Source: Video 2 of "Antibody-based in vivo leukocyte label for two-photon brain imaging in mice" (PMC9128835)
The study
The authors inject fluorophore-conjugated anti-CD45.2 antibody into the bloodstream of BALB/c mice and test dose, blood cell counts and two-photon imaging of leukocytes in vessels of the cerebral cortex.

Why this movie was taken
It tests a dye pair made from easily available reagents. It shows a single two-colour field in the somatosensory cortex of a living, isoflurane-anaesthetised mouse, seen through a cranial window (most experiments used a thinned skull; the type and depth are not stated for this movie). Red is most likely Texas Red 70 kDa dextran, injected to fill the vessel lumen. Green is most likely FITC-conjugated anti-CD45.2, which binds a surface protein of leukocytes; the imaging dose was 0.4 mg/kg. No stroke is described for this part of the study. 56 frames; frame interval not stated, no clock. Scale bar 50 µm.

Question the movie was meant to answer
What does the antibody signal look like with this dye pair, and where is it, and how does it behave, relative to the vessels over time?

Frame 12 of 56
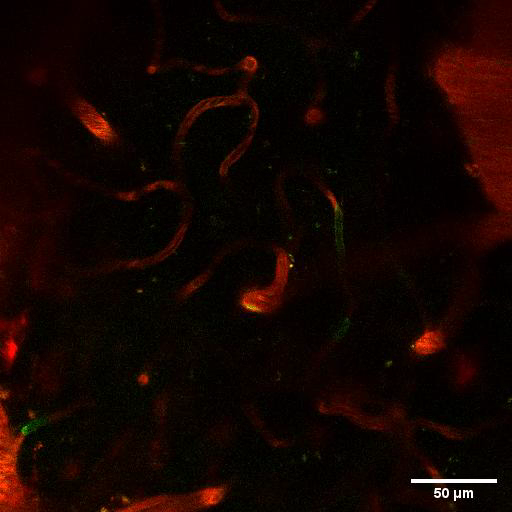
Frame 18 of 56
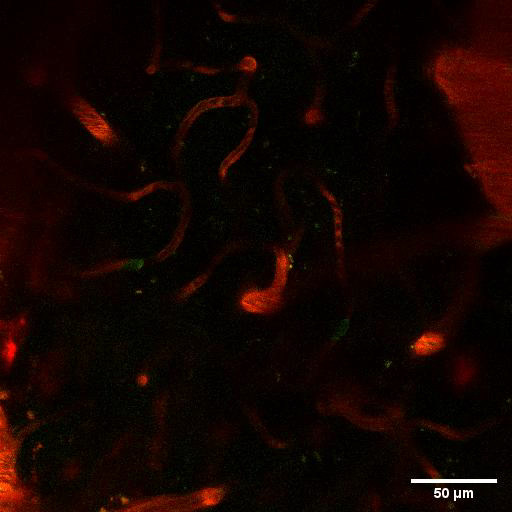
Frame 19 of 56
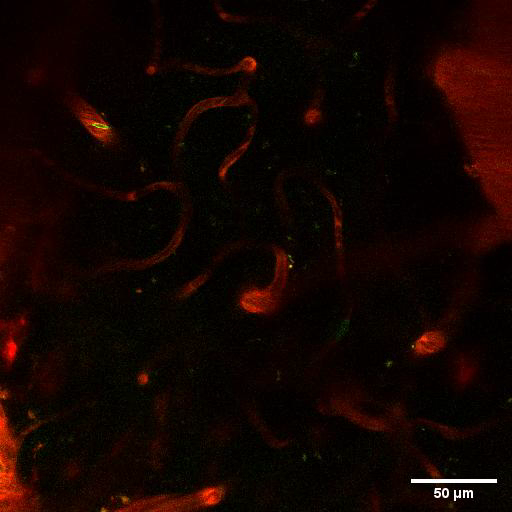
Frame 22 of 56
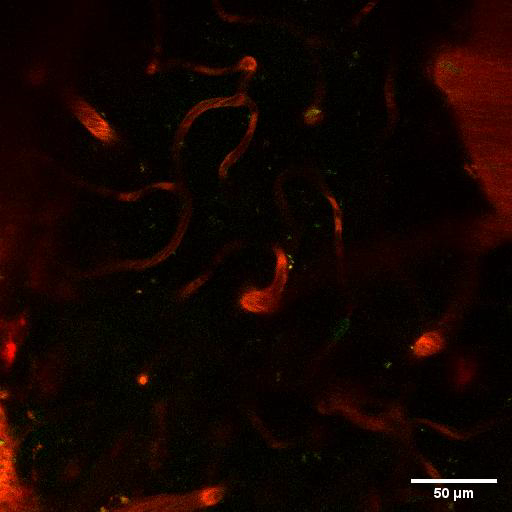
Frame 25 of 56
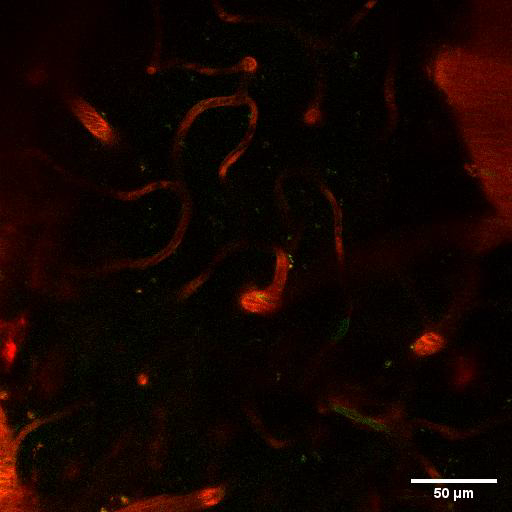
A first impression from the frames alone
Leukocyte plugs concentrate in the lower limb and are rare in the equally visible bend. Seen: almost all recorded plugs on this path lie in the lower limb, and three (18, 30, 37) lie within a few micrometres of each other where the bend straightens. The bend, also in focus and of similar length, is noted as occupied only at 47. Established: along an unbranched vessel, the chance of catching a cell in a segment is proportional to its transit time there. Inference: leukocytes slow after the bend (local narrowing, pericyte, rising resistance), or a hidden branch adds cells near the inflection. This is more specific than calling the capillary a preferred route.

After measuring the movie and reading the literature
White cells' apparent crowding past a capillary bend
White blood cells were caught ten times in the lower stretch of one brain capillary and only twice in the bend just before it, but with so few cells, and a line-by-line scan that can miss cells moving along with it, this does not show that the cells slow down after the bend.

The question is whether white blood cells in one winding cortical capillary linger after a bend. The decisive tests, leukocyte speed in each segment, a z-stack and a pericyte label, cannot be run on this movie, so any cause remains untested.

What is seen: a straightened map of the capillary, corrected for red bleed-through, shows twelve plugs in the bend and lower limb. Ten are in the limb and two in the bend, frames 39 and 47; the first reader had only 47. Frame 49 lies across the boundary. The close grouping of plugs 18, 30 and 37 is expected by chance in 97% of draws.

The original argument takes the number of cells seen as a measure of time spent. In a raster image that holds for occupied pixel-time but not for counts. The bend runs down the image and the limb across it, and flow appears to go from bend to limb. A cell descending with the scan should be drawn longer and met less often. The two plugs on the vertical path, 46 and 28 µm, are longer than all ten in the limb. The source paper itself says scan speed distorted flowing leukocytes, and the geometry is established for red cells in line scans (PMC6610068). Under equal speed, the chance of two or fewer bend plugs rises from 0.03 to 0.06-0.20, or 0.08-0.26 with random arrivals.

Three measurements go against making scan bias the answer. Occupied pixel-time, which scanning does not bias, is 5.9% in the limb and 1.9% in the bend; chance gives so large a ratio in either direction in 5-8% of simulations. The tilt expected of a cell moving during the scan is found at the trailing edge (10 of 10) but not at the leading edge (6 of 10), and the overall tilt is not significant (p 0.08-0.19). Across the field, steep streaks are not significantly longer than flat ones (p 0.32). Scan bias is therefore plausible, not shown.

Slowing is not shown either. Rough speeds lean that way but overlap, lumen width is similar in both segments, and no extra branch is visible. The occupancy ratio rests on two bend plugs, in segments chosen after looking; one more bend plug would lower it to 2.1.

All four source figures were opened and none plots position along a capillary. The other two movies show different vessels and cannot test the claim. Verdict: a real count of 10 against 2 in one vessel, marginal statistically, that does not support slowing after the bend. Nothing new is established.

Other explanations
1. True slowing after the bend (about 14%).
FOR: occupancy ratio 3.1. Rough speed estimates lean the same way: about 0.36-0.43 of scan speed from centre or moment tilt in the limb (bootstrap interval 0.10-0.81) against about 0.45-0.67 from stretch in the bend (2 plugs, assumed true length 15 µm).
AGAINST: the speed ranges overlap. Lumen width by red FWHM is 5.6 ± 0.7 µm in the bend, 5.1 ± 0.35 µm just after and 5.9 ± 0.6 µm further on, so no clear constriction, though a small one could be missed. In an unbranched tube of equal width, mean speed must be equal (established); rising resistance cannot slow one part of a series segment (inference).

2. Hidden branch adding cells near the inflection (about 6%).
FOR: single plane, so not excluded.
AGAINST: none visible. Plug 49 is continuous across the inflection. The visible third limb joins at the top of the bend, upstream of both segments if it feeds them.

3. Poorer detection in the bend (about 2%).
AGAINST: bend plugs reach 29 SD or more; the far limb is the dimmer end.

4. The same cell stuck and recounted in the limb (about 2%).
AGAINST: the limb is empty between plugs, and none repeats in successive frames.

5. Other or unknown (about 6%).

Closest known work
Nearest for the sampling issue: PMC6610068 (passages opened). D_app = D·V/(V-v): cells moving with the scan look longer. Same geometry; differs in being red cells in line scans. The step to cell counts per segment in frames is my inference, not a new finding.
Nearest for the biology: PMC11537984 (passages opened). Capillary blocks cluster near pericyte somata in Alzheimer-model mice. Differs in having a pericyte label, true stalls and disease.
PMC9128835 (source, opened): uneven leukocyte use between capillaries, not within one.
PMC10503221 (one passage opened): endothelial structure and lumen heterogeneity.
PMC8962364 (abstract only): pericyte loss increases stalling.
What is left as new: nothing established.

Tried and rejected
- Drift and duplicated frames: none.
- Clustering of 18, 30 and 37 as a special site: expected by chance (97%).
- Local narrowing: no convincing step.
- Detection loss in the bend: rejected.
- Scan bias as the whole explanation: rejected, as it does not produce the 3.1 occupancy ratio.
- Tilt as proof of motion during the scan: not accepted, since only trailing edges are consistent.
- Field-wide length against orientation: no significant difference, p = 0.32. A first hand-picked set was inconsistent (12, 26 and 34 µm) and partly a threshold effect: frame 12 measures 32 µm in a check.
- SD003 as a replicate: count too insensitive.

